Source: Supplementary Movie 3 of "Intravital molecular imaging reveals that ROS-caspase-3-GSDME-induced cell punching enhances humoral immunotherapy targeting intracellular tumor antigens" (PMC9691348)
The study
The authors inject mouse B16 melanoma cells that make a far-red fluorescent protein, tfRFP, inside the cell into the spleen, from which they travel to the liver. tfRFP serves as a model intracellular tumour antigen. Mice immunized with tfRFP beforehand are compared with non-immunized mice, using imaging in the living animal.

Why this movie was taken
It shows the non-immunized condition, for comparison with immunized mice. The exposed liver of an anaesthetised mouse was filmed on a spinning disk confocal microscope (20×/0.75 air objective) within about the first hour after injection. Magenta is tfRFP, carried by the tumour cells; the liver itself is not labelled. Two panels are shown side by side, probably two regions or examples; their relation is not stated. White arrows mark positions of interest. The methods give 30 or 60 s between time points. The first frame has no printed clock; the last reads 01:08:00. Scale bar 30 µm.

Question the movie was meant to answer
What happens to the shape and tfRFP signal of tumour cells soon after they reach the liver of a non-immunized mouse?

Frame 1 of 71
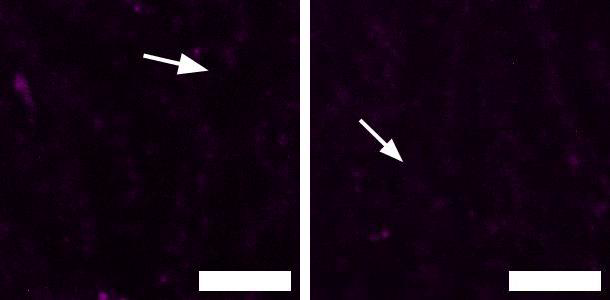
The liver here is still at baseline, with no intact tumour cell lodged at either marked position. B16 cells injected into the spleen drain through the splenic and portal veins into the sinusoids, blood channels between plates of hepatocytes. In mouse liver these are typically under 10 µm wide, narrower than a melanoma cell, so arriving cells usually wedge and deform. There they meet sinusoidal endothelium, resident Kupffer cells and passing leukocytes, none of them labelled here.

tfRFP fills the tumour cell from inside, so it reports both cell shape and membrane integrity: an intact cell should stay bright, while a ruptured one should leak its signal or shed fluorescent fragments. This mouse has not been primed against tfRFP, so the movie tests what arrest in the liver does to the cells without a pre-existing response to that antigen.

For now the tissue gives only a faint mottled signal, probably hepatocyte autofluorescence. The few brighter spots, and one elongated body roughly 10 µm long, look small and dim for whole B16 cells; they could be autofluorescent Kupffer cells, tumour fragments or cells mostly out of focus. The empty arrow tips suggest that cells will arrive there later.

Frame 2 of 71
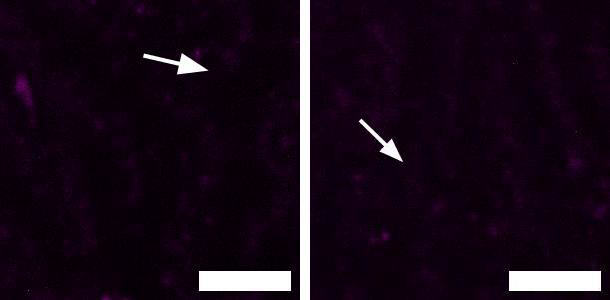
No tumour cell has arrested at either marked position yet, and the liver looks essentially as it did one time point earlier, probably about a minute ago. Blood crosses a sinusoid in seconds, so a B16 cell could pass through between frames unseen; only cells that stick or wedge would register at this sampling rate.

The elongated body and the small paired spots have stayed in place, so they are held in the tissue rather than carried by flow. That fits resident autofluorescent cells such as Kupffer cells, or tumour material already trapped, and this channel alone cannot separate the two. Their slight dimming is no larger than the flicker of the surrounding tissue and could come from breathing shifting the focal plane, so it is not evidence of tfRFP leaking out.

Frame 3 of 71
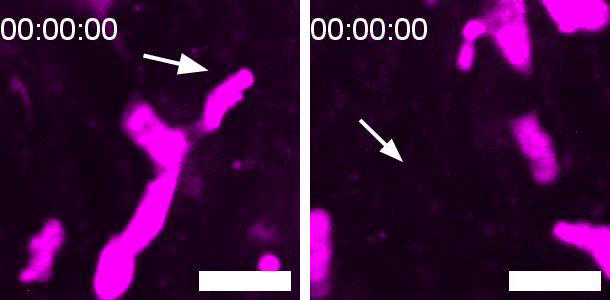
B16 cells have now reached the liver and lodged in its sinusoids, all between two consecutive frames, so their transit was too quick or unsampled to see. The clock starts at zero here, so the earlier frames are the pre-arrival baseline, with an uncertain gap before this one.

The cells have taken the shape of the vessels: single ones are rods about 20-25 µm long and 7-10 µm wide, and a bent, branching cast over 60 µm long is probably several cells packed end to end at a sinusoid junction. Wedging by size explains this better than active spreading; colon carcinoma cells about 25 µm wide also stop abruptly in mouse sinusoids about 6 µm wide (PMC2364062). A faint strand joins the cast to the cell at the left panel's arrow, perhaps stretched cytoplasm; the other arrow tip is still empty.

The tissue background has risen everywhere, to nearly double. In the companion non-immunized movie it rises as much before a cell is in view, so it could be tfRFP free in the blood, out-of-focus light or a display change. The best sign of an intact membrane is retained tfRFP, not a dark surround: a cell in that movie lost almost all its tfRFP within about three minutes, with no halo as it faded.

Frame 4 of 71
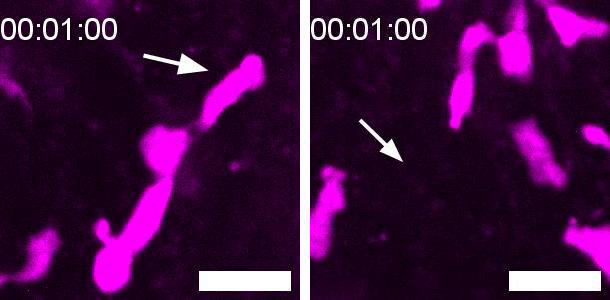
The arrested B16 cells are not yet firmly stuck: within a minute several slide or are remoulded along the sinusoids. Near the right panel's top, one cell reaches roughly 19 µm further down its channel and becomes a bent, beaded cord with a narrow neck, while the cell at the left edge shifts about 13 µm as a whole. A neighbouring cell between them barely moves, so this is not tissue drift. Such speed would be unusual for melanoma crawling; blood pressure probably pushes the soft cells through the narrow vessels. A further cell enters at the right panel's edge, and a round body near the left panel's lower right disappears, so cells are still coming and going.

In the left panel, the cast's side arm has drawn back into a compact body at the junction, supporting the idea of separate packed cells. A bud about 5 µm wide now protrudes near its far end, perhaps a bleb or cytoplasm squeezed into a side opening. The arrowed cell lengthens slightly.

The deformed cells keep their tfRFP, so squeezing has caused no wholesale rupture so far. The right arrow's site remains empty.

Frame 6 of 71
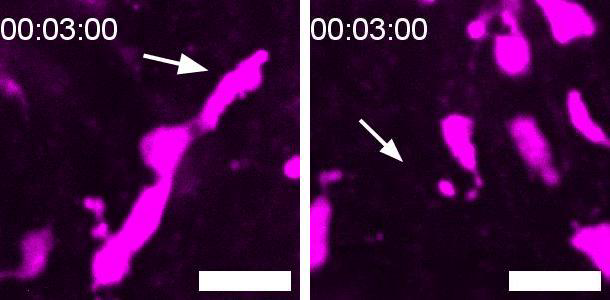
The arrested B16 cells are now starting to shed pieces. In the right panel, the beaded cord advances its leading end about 20 µm within a minute. It then gathers into a wedge about 18 µm long, whose tapered tip trails small beads beside a separate 5 µm body. The cell at the left edge has also thinned behind its head, leaving a small piece apparently detached, though an out-of-focus thread could still join them.

In the left panel, the cast's bud becomes a beaded chain about 10 µm long while the bulb beside it shrinks, as if cytoplasm were drawn into a side branch; this fits less well with a simple bleb. The arrowed cell has roughened edges and a narrowed tip.

Flow probably pulls cytoplasm into tethers that pinch off and reseal. In mouse lung, tumour particles are also formed early and are rapidly ingested by myeloid cells (PMC8849286). Wedge and pieces stay bright and together keep over 80% of the cord's area, which fits fragmentation better than whole-cell lysis, and it needs no prior immunity to tfRFP. The right arrow's site is still empty.

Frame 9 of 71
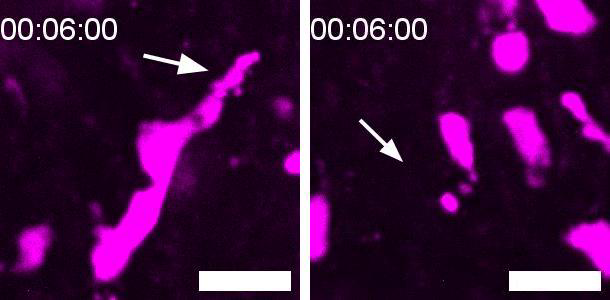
The arrested B16 cells keep losing or redistributing cytoplasm, most clearly at the left arrow. That cell first pinches at a waist, then its outer half thins over the next two minutes from about 7 µm to 3-4 µm wide, with small beads along one flank. Its far tip stays nearly in place, so the cell is being drained rather than carried away. Its inner half stays full and broadens toward the body at the junction, and tfRFP becomes continuous across the strand that had joined them. Cytoplasm may therefore be flowing back toward the cast, though flow stripping off pieces or a shift out of focus could also explain the outer half's loss.

Elsewhere, the cast's side chain and the small piece beside the left-edge cell in the right panel fade almost completely, probably retracted or swept away, while the 5 µm body below the wedge-shaped cell persists. The right-edge cell narrows into a beaded shape, and the upper cell rounds up.

The remaining cell bodies keep bright tfRFP, still favouring piecemeal shedding over whole-cell lysis. The right arrow's site remains empty.

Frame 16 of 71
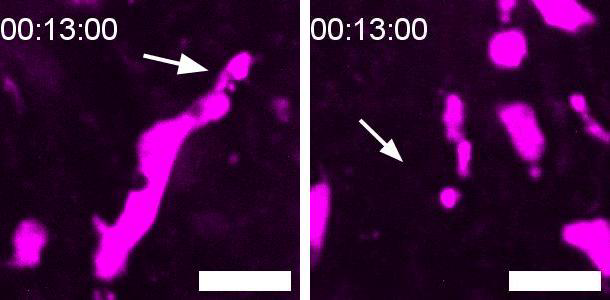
The trapped B16 cells are now being drawn into larger beads joined by necks, and some of the beading proves reversible. In the right panel, the wedge-shaped cell stretches at about 10 min and a minute later has narrowed into two bright segments, about 15 and 12 µm long. tfRFP stays high across the waist, so they look joined, although blur could hide a very small gap. Shear probably pulled out this neck; nothing suggests cell division. The 5 µm body below stays put, and the gap above it falls to background.

At the left arrow, the outer end pushes out a roughly 15 µm chain of three beads by 10 min, then draws them back into one body about 9 µm long by 12 min. Signal runs on from the chain to the inner cell, so the beads were probably still joined by membrane, and the earlier thinning was at least partly redistribution of cytoplasm, not simple loss.

A separate body at the left panel's right edge creeps out of view between 8 and 10 min while the tissue holds nearly still, so some bodies are still mobile. The remaining pieces keep bright tfRFP, indicating resealed or continuous membranes. The right arrow's site is empty.

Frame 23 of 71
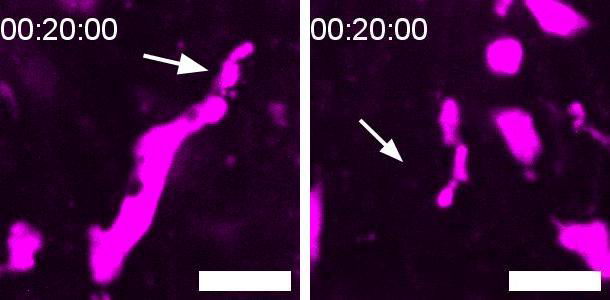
The B16 pieces are joining up as well as separating. In the right panel, the 5 µm body puts out a short process at 14 min that reaches the lower bright segment by about 16 min and stays linked, making a three-part string. A membrane bridge too thin to see, now refilling with cytoplasm, would explain this; so would a motile fragment or a phagocyte carrying it. Contact alone does not prove fusion, but the gap here had been dark, so a dark gap need not mean a finished break.

The right-edge cell breaks down further: its rounded end becomes 3-4 µm beads within a minute, and its tail thins and dims, through lost or displaced cytoplasm. At the left arrow, the outer body shortens, then extends a finger about 8 µm long at 19 min, which thickens by 20 min.

The cast's flank now carries a round, dim pocket about 4 µm across, partly closed by a thin bright rim. An unlabelled blood cell or leukocyte pressed into the tumour cell could make it, as could a vacuole; the marker cannot tell. Otherwise the larger cells largely keep their shape and bright tfRFP, so the remodelling is concentrated in thin, strung-out parts. The right arrow's site is empty.

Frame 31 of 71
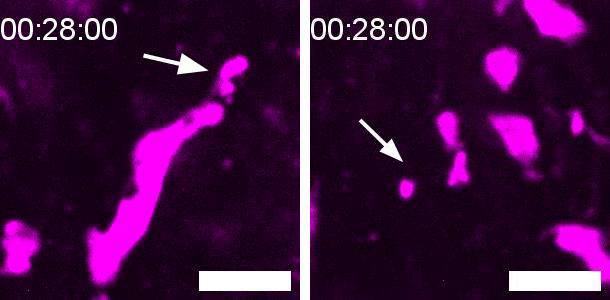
A piece of tumour cell has now broken away from the three-part string and moved off sideways. In the right panel, the lowest body stays linked while drawing up against its neighbour until 25 min. By 26 min it has parted, and it travels at 4-5 µm per minute, stretched along its path, before slowing into a compact body about 6 µm across near the right arrow at 28 min. Part of the linking process remains as a wider foot on the segment left behind, so the link was temporary. The arrow therefore marks a fragment's arrival, not an intact cell's as I first guessed.

At that speed, a motile phagocyte carrying the piece is plausible, and open flow would probably have swept it out of view. However, no phagocyte is labelled, and slow, obstructed flow or a self-propelled cytoplast could also explain it.

The round upper cell grows a point by 28 min. The left-edge cell dwindles to a sliver as it slips past the border of the view, so its fading cannot be read as tfRFP loss. At the left arrow, the outer piece bends and recoils without leaving. The cast remains bright and largely unchanged.

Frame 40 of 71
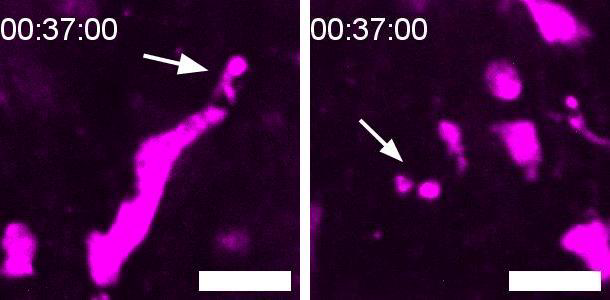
The three-part string keeps losing pieces, and a second fragment follows the first toward the right arrow. Its lower segment stays broad-footed until 32 min, stretches by 34 min, and parts from a small bead left on the upper segment by 36 min. At 37 min it is a rounded body 6-7 µm across, beside the first fragment, which has barely moved.

Thinning of the neck before release fits a tether pulled until it pinches off. The shared route and stopping place suggest a common sinusoid with slow or obstructed flow, although one phagocyte gathering pieces, or several working there, would look the same.

The round upper cell also changes: by 36-37 min its tfRFP is concentrated in one half, leaving a dim, rounded half. Cytoplasm may have drawn together, leaving a thin or dilute bleb, or that half may have tilted out of focus. A leak that emptied the shared cytoplasm should have dimmed both halves, so it is less likely. The right-edge cell splits into two beads. At the left arrow, the outer piece keeps a round head and forked stalk, while the cast's nearby tip thins and becomes beaded.

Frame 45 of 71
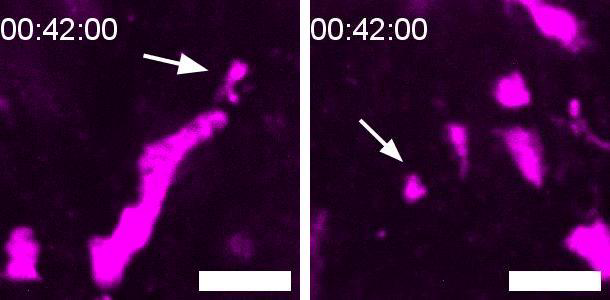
The two tumour fragments at the right arrow have come together and now behave as one body. They touch at 38 min, form a single mass by 39 min, and by 42 min look like a triangular body about 7-9 µm across, with no gap left. One phagocyte, perhaps a Kupffer cell or neutrophil, gathering both pieces would explain this well and becomes somewhat more likely, since the mass reshapes each minute while hardly moving away. Cytoplasts pressed together by flow, or overlapping in depth, would look similar, and membrane fusion cannot be resolved.

The round upper cell regains nearly even tfRFP by 40 min and then turns angular, so its dim half was more likely a retracting bleb or a tilt out of focus than a leak. The broad cell below it narrows into a taper as its terminal bud merges into the tip. The string's remaining segment draws its bead into a thinning tail. At the left arrow, the outer piece only changes shape, and no larger body in view loses its tfRFP.

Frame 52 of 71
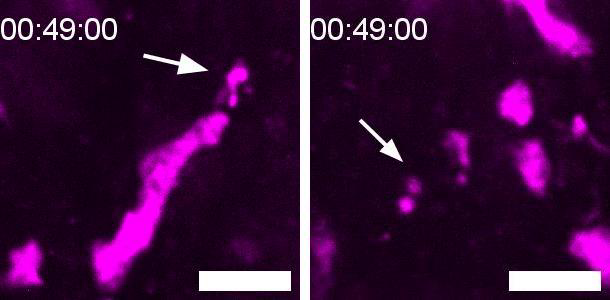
The fragments near the right arrow part again, so their earlier merging was contact or overlap at least as plausibly as fusion. The joined mass lengthens from 44 min, narrows at a waist by 47 min, and by 48 min is two rounded bodies about 7 µm apart, one clearly dimmer. This weakens my earlier reading that the pieces had become one body. Two phagocytes separating, or cargo moving within one, remains possible, but so does a fused cytoplast pinching in two. The dimmer piece may hold less tfRFP or lie out of focus.

The string's remaining segment repeats the shedding sequence: its tail thins to a thread by 44 min, and its tip rounds into a bead about 3 µm wide by 48 min, probably still tethered. Tension thinning a membrane tube until it beads would produce this.

The broad cell withdraws its dim shoulder and becomes a compact spindle. The cast keeps its outline, but its shoulder turns dim and mottled, and cells in both panels have been slowly dimming since about 40 min. A change shared by separate cells points to focus or bleaching more than to local rupture, although slow tfRFP loss cannot be excluded.

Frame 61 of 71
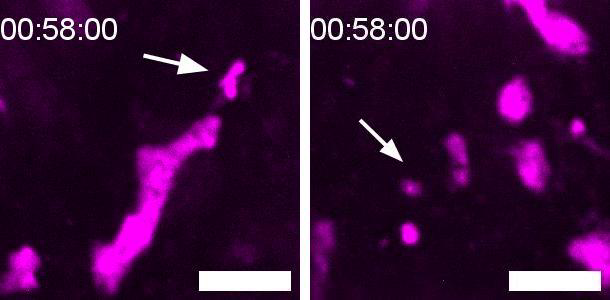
The two tumour fragments near the right arrow now move much further apart. They sit almost still until 55 min; then the brighter one stretches along its path at 56 min and by 57 min is compact again, 8-9 µm from where it began and about 15 µm from its dimmer neighbour. This pause-then-go movement at roughly 4 µm per minute, while the neighbour stays behind, is what a crawling phagocyte with cargo could produce. A tether giving way or a brief return of flow could do the same, and no phagocyte is labelled.

The string's remaining segment does not shed its bead: by 52 min the bead has refilled into a lobe about 5 µm wide, joined across a narrow waist. Membrane continuity therefore probably persisted, with cytoplasm flowing back.

At the left arrow, the beaded outer piece becomes a bending rod, then a compact two-lobed body, still in place. The cast turns angular at its shoulder and stays dim and mottled there. The larger cells remain plainly visible but dimmer than at 40 min in both panels, and the left-edge cell is well back in view, though dim. Focus drift probably explains much of this; none of the larger bodies vanishes, nearly an hour after arrest.

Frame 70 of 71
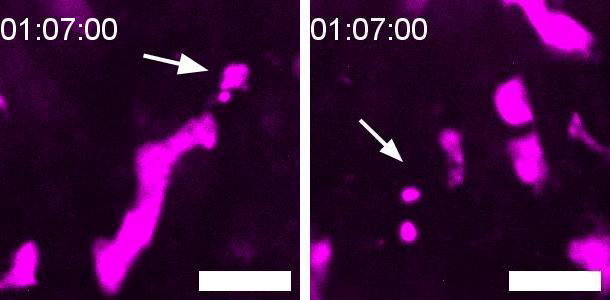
The arrested B16 cells have settled: over an hour after lodging, the larger bodies still hold tfRFP, and remodelling is mostly confined to thin pieces. At the left arrow, the outer piece pushes out a side arm by 62 min, becomes three-pointed, then gathers into a compact body about 8 µm across with a 3 µm bead beside it. Hidden membrane may still join them. The right-edge bead spreads into a thin, forked strand along its tail, probably by cytoplasm draining or by handling from an unlabelled cell.

The two fragments near the right arrow stop travelling and end about 12 µm apart. The dimmer one fluctuates and nearly matches its neighbour by 67 min, which points to focal position rather than lost tfRFP. At 65 min cells in both panels brighten together in a single frame, so much of the preceding slow dimming was probably also a focus change. The string's lower lobe stays dim as its upper part brightens, perhaps because its cytoplasm is draining back upward or because it lies at another depth.

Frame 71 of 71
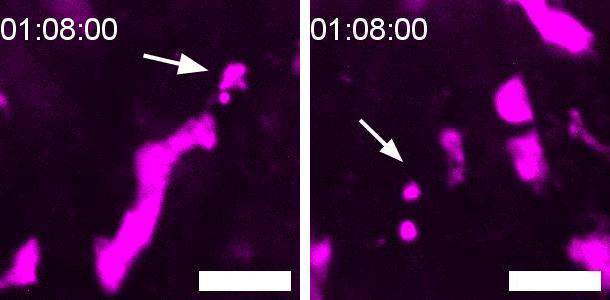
In this last minute the arrested B16 cells hold still while their small pieces keep changing shape, the pattern of much of the past hour. At the left arrow, the outer piece goes from compact to angular and notched, with its 3 µm bead still beside it. Near the right arrow, the upper fragment becomes taller and slightly pointed, shifting only about 1 µm. Cytoplast contractility or handling by an unlabelled phagocyte could explain this. The string's lower lobe stays dim, and the forked strand at the right edge looks slightly weaker, a change too small to separate from focus.

The cast and the larger cells end bright. In this non-immunized mouse, then, lodging deforms tumour cells and strips off pieces, some of which travel, but these larger bodies do not undergo the near-complete tfRFP loss within minutes that one cell shows in the companion non-immunized movie. Saturation could hide modest tfRFP loss, and their survival beyond this is untested. Fragmentation with retained signal is therefore one outcome without prior immunity, not the only one.

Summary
B16 cells carried from the spleen in portal blood wedge in liver sinusoids narrower than themselves. tfRFP inside the cells reports their shape and, when it is retained, an intact membrane. The liver starts with only faint signal; by clock zero, after an uncertain gap, rod-shaped cells and a branching cast over 60 µm long have lodged. In the first minutes some slide or reshape, probably pushed by blood pressure, and by 3 min they carry beads and apparently detached pieces. At the left arrow, the outer cell thins and narrows to a small body while its inner part seems to join the cast. In the right panel, the wedge-shaped cell draws out a neck and, with a small body below, becomes a three-part string by 16 min. Pieces leave it at about 26 and 36 min and stop near the right arrow, where they touch at 38-39 min, part by 48 min and separate further at 55-57 min. Several beads refill, so some gaps hide membrane bridges. Cells in both panels dim slowly from about 40 min and brighten together at 65 min, mostly a focus effect. At 68 min most larger bodies remain bright.

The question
Soon after arrest, the tumour cells deform to fit the vessels, and some lose pieces that hold bright tfRFP, but most larger bodies keep their signal for 68 min. The evidence against lysis here is this retained signal, not the lack of a halo: in the companion non-immunized movie, one cell loses nearly all its tfRFP within about three minutes, with no halo as it fades. So both outcomes occur without immunization. Local dimming in this movie is better explained by cytoplasm moving, pieces leaving or focus shifting. The movie answers partly. Frames 3-6 show lodging and early beading, frames 23-40 the string and its fragments, and frames 52 and 71 the persisting bodies. Saturation could hide modest loss, few cells are seen and viability is not measured. In the companion immunized movie, some cells fade strongly over the first tens of minutes beside others that stay bright, but single fields cannot give rates.

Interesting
1. Two fragments leave the string by the same route and stop together (26-37 min); one moves on after a pause (55-57 min) at about 4 µm per minute. Phagocytes may be carrying tumour antigen early, without prior immunity; in mouse lung, tumour particles are rapidly ingested by myeloid cells (PMC8849286). Low to moderate confidence; slow flow or motile cytoplasts also fit. Test: label Kupffer cells, neutrophils and plasma, then repeat after clodronate depletion.

2. Beads withdraw or refill (10-12 and 48-52 min), and the wedge-shaped cell's two halves keep signal across their waist, so apparent fragmentation may be partly reversible through thin membrane tethers. Moderate confidence; focus shifts contribute. Test: a membrane reporter with fast z-stacks, and photobleaching one bead to see whether tfRFP returns from its neighbour.

3. Thin, strung-out parts remodel for an hour while the cast changes only slowly. Cells packed in a vessel may shield one another from shear or phagocytes. Low confidence, from one cast. Test: compare single and clustered cells in many fields while measuring local flow.

